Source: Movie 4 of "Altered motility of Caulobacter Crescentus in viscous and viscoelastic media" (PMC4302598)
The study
The authors film swarmer cells of this bacterium, which swim with a single rotating flagellum, in ordinary growth medium (PYE) and in media thickened with glycerol or with the polymers PEG or PEO. They compare wild-type cells with mutants lacking pili.

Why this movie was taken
It is one of four clips (wild-type and Δpilin, each in PYE and in PEG) used to look at how cells change swimming direction. Here the cells are Δpilin (no pili, flagellum present) in PYE containing PEG 35000, 4% by weight according to the text; measured viscosity about 4.65 cP, against 0.98 cP for PYE. Single panel, no fluorescent marker: 20x phase-contrast optics, with cells appearing as bright spots on a dark background. The sample is a layer about 10 µm thick between slide and coverslip. Recorded at 125 frames/s; 375 frames, about 3 s. No clock or scale bar in the frames; the pixel size is not given.

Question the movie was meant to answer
How do cells without pili move in this polymer medium, and do they reverse their direction of travel, and if so when and how often?

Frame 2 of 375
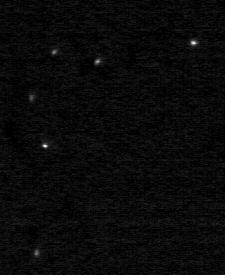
Each bright spot is a single Caulobacter swarmer cell, normally a curved rod a couple of micrometres long with one flagellum at a pole. A rotary motor in the envelope, driven by ion flow, turns a helical filament too thin to see here. From other work, clockwise rotation pushes the body forward and counter-clockwise rotation pulls it backward, so a motor switch reverses travel; when a cell returns from backward to forward swimming, the flexible hook can buckle and flick it onto a new heading. Wild-type swarmers also carry pili at the flagellated pole. These mutants lack pilin and cannot build the filaments, so any reversal here must arise without pili. PEG raises viscosity almost fivefold, so the motor works against greater drag, which should slow rotation and swimming. The test is whether reversals persist under this load, and when they occur.

Six cells are well separated, so each probably swims independently of its neighbours. Some look slightly elongated, but flagellar poles cannot be identified. Sharp and faint cells probably lie at different depths in the 10 µm layer, though body tilt could contribute. One frame cannot reveal who is swimming, in which direction, or whether any motor has switched.

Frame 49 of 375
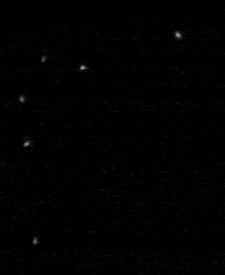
The pilus-less cells are all changing position in the PEG medium, so their motors are probably still propelling them against the added drag. Over about 0.38 s, four cells keep nearly constant headings, as expected if each motor held one rotation sense. The faint cell above the initially brightest left-hand cell behaves differently: it descends, nearly stalls at about 0.24 s, then climbs away, turning by roughly 100° without retracing its path. This is a candidate motor switch. In Caulobacter a backward-to-forward switch lets the hook buckle and turns the cell by about a right angle, whereas a forward-to-backward switch turns it by about 180° (PMC7568532), so the angle here fits a flick better than a plain reversal. The cell below it bends more gently, by about 50°, without an obvious stop, which could be a flick, rotational diffusion or curved swimming near the glass.

Five cells share a clear leftward component, so slow fluid drift may add to their swimming. Drift could open a true back-and-forth reversal into the bent path seen here. The differing headings and the turn argue against drift alone, but the flagellar pole is unresolved, so the rotation sense remains unknown.

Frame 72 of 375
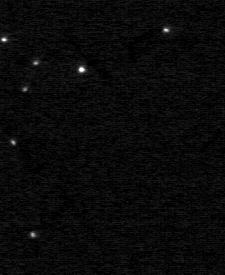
The clearest candidate for a motor switch is now the cell nearest the middle of the upper group. It creeps leftward for about 0.12 s, nearly stops at about 0.52 s, then sets off right and slightly down, turning by roughly 135°. It leaves its incoming path within about half a body width, so this is a sharp turn and not a clean retrace; a switch with a flick would fit. The body also brightens and rounds up within a few frames, so it probably tips out of the focal plane. With only about 0.06 s of travel so far, that tilt alone could explain part of the displacement.

The faint cell that turned earlier keeps climbing but veers from up-left to up-right, and the cell below it turns from left toward up-left. Neither stops or doubles back, so these are probably curved swimming near the glass or rotational diffusion. The remaining original cells progress without backtracking.

A seventh cell enters at the left edge heading right. With three cells now moving right, the earlier suggestion of shared leftward drift weakens: any drift is too slow to set these paths.

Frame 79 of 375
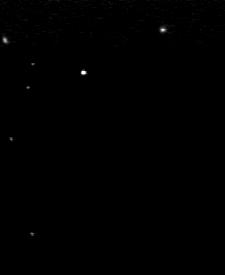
The bright cell nearest the middle of the upper group keeps moving right and increasingly downward for another 0.06 s, roughly doubling its travel since the turn and carrying it farther from its incoming path. The sustained displacement favours a motor switch over a single wobble, but the body stays bright and round, as if standing partly on end, so a tilted or steeply swimming cell remains possible. If the motor did switch, it can do so without pili under this added drag, though the unseen pole leaves the rotation sense unknown.

The other cells do not double back. The faint cell still climbs to the upper right, while its neighbours above and below travel left and up-left respectively. The lower of these swings its long axis toward vertical, as a gradually turning swimmer would. The left-edge cell barely advances as its axis tilts, so body wobble or rotational diffusion is as likely as a flick. The faint cells' abrupt dimming is probably a recording effect, since the background darkens too, and not evidence of diving.

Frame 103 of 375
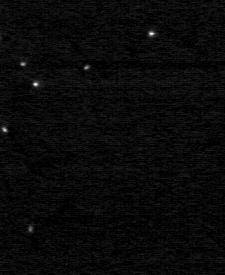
Two pilus-less cells probably switch their motors here, almost together at about 0.67 s, so direction changes appear to persist under PEG load. The left-edge cell, which had entered heading right, stalls, then travels left along its own incoming path and almost leaves the field. Its barely advancing, tilting phase, read earlier as wobble or rotational diffusion, now looks more like the pause around a reversal, because the departure is directed and retraces the entry. Part of it is cut off by the field edge, so the case is good but short.

The bright middle cell also ends its rightward-downward travel: it stalls, then moves up and gradually right, for a net turn of roughly 120–140° about 0.15 s after its first sharp turn. This could be a second switch. The body loses its rounded, bright look as it leaves, so a tilted cell settling back into the focal plane could also contribute, and the unseen pole keeps the order of rotation senses a guess.

The other cells do not double back, but three of them slow. The lowest cell stops climbing and holds nearly still at the end of the interval. The lower faint cell, now bright, bends smoothly from up-right toward right and loses speed, and so does the cell below it as it nears the left margin.

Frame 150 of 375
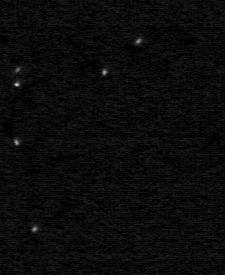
At least four pilus-less cells probably switch their motors in this interval. Two reverse near its start, 0.02 s apart. The formerly faint cell, now the bright one below the upper-left cell, stops its rightward swim and goes back left along its own track, a run it keeps for over 0.35 s. The cell at the left margin stops climbing and backs down and to the right along its incoming path for a similar time, with its long axis still on that line, as expected if the flagellum changes rotation sense without the body turning around.

The lowest, isolated cell changes direction twice in about 0.2 s: after its halt it turns off down and left, by roughly 110–125°, then at about 1.0 s reverses along that short leg and continues right and slightly up. The first turn would suit a hook-buckling flick and the second a plain reversal. The upper-left cell stalls at about 1.0 s, first backs down and right close to its incoming path, then bends to swim straight down as its body swings toward vertical.

A fluid pulse is unlikely, since these cells reverse toward different directions while the others keep swimming. The middle cell arcs from up-right through right to downward without stopping, as a cell circling near the glass might, and the uppermost bends gradually from left toward down-left.

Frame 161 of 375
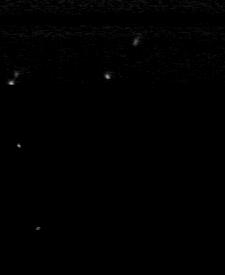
No pilus-less cell makes a new reversal in this 0.09 s, so each motor probably holds its rotation sense. The lowest, isolated cell keeps going right and slightly up, extending its return to about 0.3 s and making a brief wobble a weaker explanation than a motor switch. The upper-left cell likewise continues downward after its sharp turn. It nears the bright cell below, which still travels left without deflection, so neither visibly redirects the other.

The cell at the left margin is the long-resident one that backed away from the edge, and it keeps heading right and down, lengthening that run to over 0.4 s. Its apparent long axis, like the middle cell's, changes tilt within a few frames while it keeps advancing, probably because the curved body counter-rotates and wobbles against flagellar torque. The middle cell bends from downward to down-right, opposite to its earlier arc, so steady circling near the glass fits less well. The lower field's abrupt darkening is a recording effect, not cells diving.

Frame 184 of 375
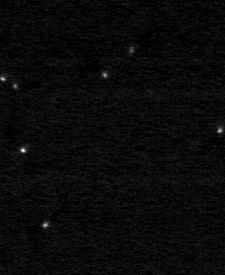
The middle cell probably switches its motor again, about 0.05 s into this interval: it finishes its run down and right, pauses only briefly, then backs up and left along its incoming path for about 0.13 s. The heading changes by nearly 180° and the two paths overlap within a fraction of the cell's width, so a reversed flagellum explains this better than a curved path; the body looks too round here to show its own orientation. This comes about 0.8 s after the same cell's first sharp turn, suggesting that one pilus-less motor can switch repeatedly under PEG load. The flagellar pole, and so the rotation sense, remains unknown.

The lowest cell extends its return to over 0.4 s, a sustained run that makes wobble an unlikely explanation. The upper-left cell passes just beside the bright cell, keeps descending and slows, while the bright one continues left and slightly up; again neither visibly deflects the other. The left-margin cell continues right and down. The uppermost cell bends from down-left to nearly straight down without stopping, so gradual reorientation is likelier than a flick. A new swimmer enters at the right edge heading left and down, so opposing headings persist, arguing against shared drift.

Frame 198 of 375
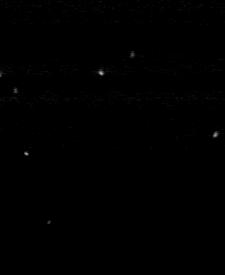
No pilus-less cell makes a new reversal in this 0.11 s, so each motor probably keeps its rotation sense. The middle cell keeps backing up and left, roughly doubling its return to about 0.25 s, which strengthens the case for another motor switch over a brief wobble. The lowest cell's return now exceeds half a second; its sudden dimming comes with a darker background and is probably a recording effect.

Both cells cover about as much ground as most neighbours that have not just reversed, so the flagellum probably propels them about equally well after a switch, even against PEG drag. The long axes of the lowest and right-hand cells lie close to their different headings, as expected of active swimmers.

The uppermost cell holds its nearly straight downward course. The upper-left cell descends at about the same pace as the others, slower than before it passed the bright cell, and the bright cell begins to leave the field.

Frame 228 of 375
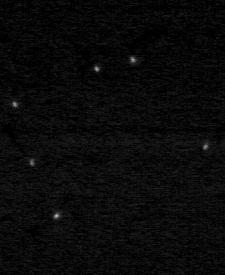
No pilus-less cell has yet backed up by a visible distance in this 0.24 s, but the uppermost is probably at a motor switch: it swims downward for about 0.14 s, then holds nearly still for the last 0.1 s. Stalls accompanied earlier reversals, though swimming steeply through the layer would also hide its motion.

The lowest cell continues up and right, so its return now lasts over 0.8 s. Runs after a switch can evidently be long, without regular back-and-forth. The middle cell also keeps backing up and left, but now at roughly half its neighbours' pace; since the lowest cell loses no speed in its own return, the slowing is more likely tilt or drag near the glass than weaker thrust after a switch.

The upper-left cell roughly doubles its downward speed midway without changing course, more like varying thrust, drag or tilt than a reversal. The left-margin and right-hand cells progress steadily, while the bright cell has left the field.

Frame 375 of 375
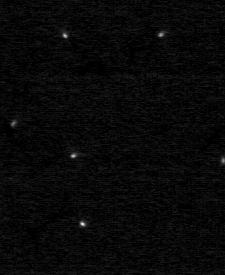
The pilus-less cells go on swimming and switching under PEG load to the end of the clip, and the same six stay in view throughout. Five of the six change direction; only the middle cell keeps its motor in one sense, swimming up and left in an unbroken run that now exceeds 1.6 s.

Three cells retrace their paths closely, as a motor reversal predicts. The uppermost comes out of its stall straight back up its incoming path. The right-hand cell stops at about 1.97 s and returns up and right along its track. The upper-left cell, near the left edge, reverses at 2.5 s and climbs back. The lowest cell reverses at about 2.36 s, closely at first, then veers away down and right.

Other turns leave the old path. The right-hand cell, after about 0.55 s of backing, swings by roughly 90–110° and swims down the right edge. The left-margin cell turns at about 2.1 s from downward to up-right, settling near 130°. The uppermost turns again at about 2.2 s, by roughly 160°, and the upper-left cell changes course twice more between 2.7 and 2.85 s. A retrace followed by an oblique turn is what a plain reversal and then a hook-buckling flick would give, as reported for Caulobacter swarmers (PMC7568532), but the flagellar pole is unseen, so the order of rotation senses stays a guess. Intervals between turns range from about 0.1 s to over 1.3 s.

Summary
Each Δpilin swarmer swims with one polar flagellum, so a motor switch should make it back up without turning its body. Cells crossed the PEG medium on differing headings throughout, with no shared motion, which fits active swimming and not drift. A faint left-hand cell stalled and turned by about 100° near 0.24 s. The middle cell turned sharply at about 0.5 and 0.67 s, while tipping out of focus, then cleanly reversed at 1.34 s and kept that run to the end. The left-edge visitor left the way it came from 0.67 s. At about 0.84 s the formerly faint cell and the left-margin cell each reversed along their own paths. The lowest cell turned at 0.8 s, reversed at 1.0 s, held that run for about 1.4 s and reversed again at 2.36 s. The upper-left cell doubled back and curled downward at 1.0 s, then reversed at 2.5 s. The uppermost reversed at 1.79 s and the right-hand cell at 1.97 s; both later turned more obliquely, as did the left-margin cell. Other bends were gradual, probably rotational diffusion or swimming near the glass.

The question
Answered for this clip: cells without pili swim in PEG and very probably reverse, so pili are not required. The best cases closely retrace their paths: the formerly faint cell (frame 104), the left-margin cell (106), and the middle (167), uppermost (224), right-hand (246) and upper-left (313) cells. The lowest cell (124 and 295) and the left-edge visitor (84) are good support. About ten further turns leave the old path and are weaker candidates. Together that is nine near-retraces and about ten other abrupt turns in roughly 19 cell-seconds, or about 0.5 to 1 per cell per second, a very rough figure. Times were irregular, with intervals from about 0.1 s to over 1.3 s. The clip cannot show rotation sense or absolute speed. In the companion PYE clip, the single Δpilin swimmer followed from start to end crossed the field about three times faster, if magnification is the same, with one near-retrace and one turn of about 100°. In the wild-type PEG clip only one cell clearly swam, and it also reversed, so no difference from wild type can be judged.

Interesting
First, most cells slowed to near standstill for only a few hundredths of a second around a reversal, up to about 0.1 s in the uppermost cell. The motor may slow before switching, or the filament may need time to rebuild thrust; swimming steeply through the layer could look the same. Confidence is moderate to low. Three-dimensional tracking with a labelled filament, or a bead on the motor, would test it.

Second, some direction changes retrace the path while others turn by roughly 90–160°, and in several cells an oblique turn comes next to a retrace in the sequence. In Caulobacter, forward-to-backward switches reverse the path and backward-to-forward switches flick the cell by about a right angle (PMC7568532). The pattern here fits that loosely: the lowest cell made two near-retraces in a row. Confidence is moderate to low, because the flagellar pole is unseen. Labelled flagella and hook-stiffness mutants would test it.

Third, pace varied within runs: the middle cell slowed to about half its neighbours' pace partway through its return, and the upper-left cell doubled its speed without changing course. Thrust may vary, or drag near the glass or tilt may change. I am fairly sure of the pace changes but not their cause. Tracking depth and speed together in thicker chambers would separate these.

